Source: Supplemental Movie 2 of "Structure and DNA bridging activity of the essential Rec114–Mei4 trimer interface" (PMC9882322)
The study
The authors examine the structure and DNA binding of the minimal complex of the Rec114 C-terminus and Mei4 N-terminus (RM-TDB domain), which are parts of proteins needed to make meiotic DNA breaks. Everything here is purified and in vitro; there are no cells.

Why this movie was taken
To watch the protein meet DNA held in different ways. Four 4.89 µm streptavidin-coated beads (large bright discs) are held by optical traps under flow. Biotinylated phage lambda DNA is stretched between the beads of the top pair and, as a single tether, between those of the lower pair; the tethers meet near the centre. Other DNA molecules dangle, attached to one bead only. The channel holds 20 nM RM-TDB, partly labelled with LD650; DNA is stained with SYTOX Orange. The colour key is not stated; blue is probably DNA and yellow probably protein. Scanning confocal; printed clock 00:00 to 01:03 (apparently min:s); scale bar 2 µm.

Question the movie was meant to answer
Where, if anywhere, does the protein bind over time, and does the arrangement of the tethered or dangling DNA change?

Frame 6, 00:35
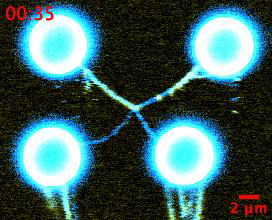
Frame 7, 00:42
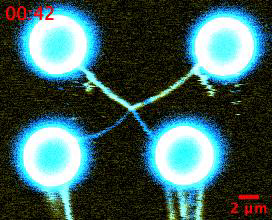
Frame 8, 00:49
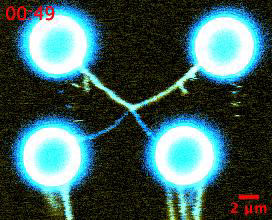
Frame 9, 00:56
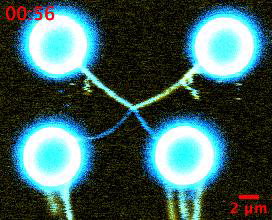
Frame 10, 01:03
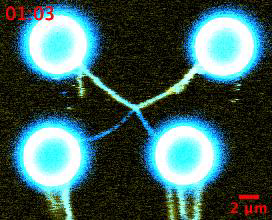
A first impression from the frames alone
Protein coating crosses the contact along the upper DNA but does not visibly enter the lower tether. Seen: from 00:35 protein reaches the crossing, and by 00:42 it extends onto the opposite upper arm. Both lower arms, which touch the coated DNA, keep their bare appearance to 01:03. Inference: binding needs a parallel partner or a DNA state the lower tether lacks, and a crossing at an angle is not enough. This is a control inside one field, in the same protein solution. Continuity along the upper DNA alone, with one-dimensional spreading, would also give the boundary.

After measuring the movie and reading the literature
Protein coats bundled DNA, skips crossed single strand
In one movie, a meiotic DNA-bridging protein coats the upper, bundled DNA past the point where another DNA crosses it, but puts no visible coat on either arm of that single crossing DNA, as the source paper itself reports.

What cannot be tested comes first: tension is not matched or given for this movie, the crossing angle is not varied, and only merged colour frames exist. The cause of the boundary is therefore inferred.

The observation holds. Neither of the two lower arms carries a protein track in any of the five frames from 00:35, in the one movie with crossed tethers. Near the crossing, red signal, a proxy for protein, rises from 42±14 to 614±104 on the upper-left arm and from 121±52 to 381±237 on the upper-right. The lower-left arm changes by 47±41 and the lower-right by 33±11. The last value, and brief higher readings on the lower-left at 00:21 and 00:42, mean that sparse binding is not excluded; a coat like the upper one is.

The coat does not simply run across. The left front passes the crossing by only about 0.5-1.5 µm, and most of the right arm is coated by separate growth from the right bead or from a spot on that arm.

The best explanation is the authors' own: the protein coats DNA where it can bridge coaligned duplexes. Dangling DNA zips onto the upper tether as a partner. In four of four frames the advancing front sits within about 5 pixels of the point where the dangling DNA joins, and the authors' arrows show the same. The lower tether is one duplex that diverges from the contact. In the one lone-tether movie no coat forms, and its single late focus does not widen over three frames, which speaks weakly against spreading along one molecule. The lower-left arm looks slack yet is uncoated, which speaks against high tension as the cause. The lower-right arm is about twice as bright in DNA as the lower-left; if that meant two duplexes it would count against the explanation, but Fig. s9a has the same asymmetry.

The reader's 'a crossing at an angle is not enough' is not kept. The authors saw bridging begin at or near the crossing in 21 of 23 trials. Here the crossing was not the first site.

The finding is in the source paper: the text cites this movie's bottom beads as uncoated, Fig. 5c shows the separate protein channel, and Fig. s9a gives a second example. Fig. s10 shows that single tethers gain foci. The journal version repeats it. Cohesin and H-NS show related bridging. Only per-arm numbers and the two-front detail are added. Interest is low.

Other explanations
(1) Spreading confined to the molecule it began on, no partner needed: about 5%. Same boundary predicted. Against: the one focus on a lone tether in Movie 4 stays 13-14 px wide in 3 of 3 frames (about 7 s), and the focus in Fig. s10b stays put (held at 60 pN, so not a matched test). The front following the dangling branch also fits partner zipping better. 
(2) Tension or DNA state differs: about 8%. High tension reverses bridges. Against: the lower-left arm is curved and slack-looking yet uncoated. Not excluded. 
(3) Sparse binding below detection: about 5%. Below roughly 10-15% of the upper density would be missed, and the lower-right 33±11 leaves room for it. Single tethers do acquire foci in the paper, with mean waiting of roughly 115 s (read off Fig. s10a), longer than this movie. 
(4) Lower tether not a single duplex: about 2%. Lower-right DNA display signal is about twice lower-left (497-593 vs 228-282). This counts against the partner model if it means two duplexes. The Methods describe a force-distance check for single tethers and Fig. s9a has the same asymmetry.

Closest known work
Nearest: PMC9882322 (opened, source): same movie, same control, same inference. Left as new: only per-arm numbers and the two-front detail. 
PMC10393192 (opened, its Genes Dev version): repeats this, and gives bundling in 5 of 8 trials. 
PMC6881171 (opened): cohesin bridges need proximity of two duplexes, tested on crossed DNAs; differs in being discrete, ATP-dependent sliding bridges. 
PMC4337669 (opened): bridged H-NS filaments; differs because H-NS also coats single duplexes.

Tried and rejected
Joint path tracing failed and its numbers were dropped. Frame 2 lower arms mis-traced, excluded. Leak into lower arms: only ~0.5 µm blur at contact. Display bleed: a bare lone tether shows red offset 12-22, like the lower arms. True crossing of the coat: only about 0.5-1.5 µm; rest is a second front. Dropped the claim that an angled crossing is insufficient, because 21 of 23 trials in the paper speak against it. Angle and tension tests cannot be run. Literature searches gave nothing closer than the source.

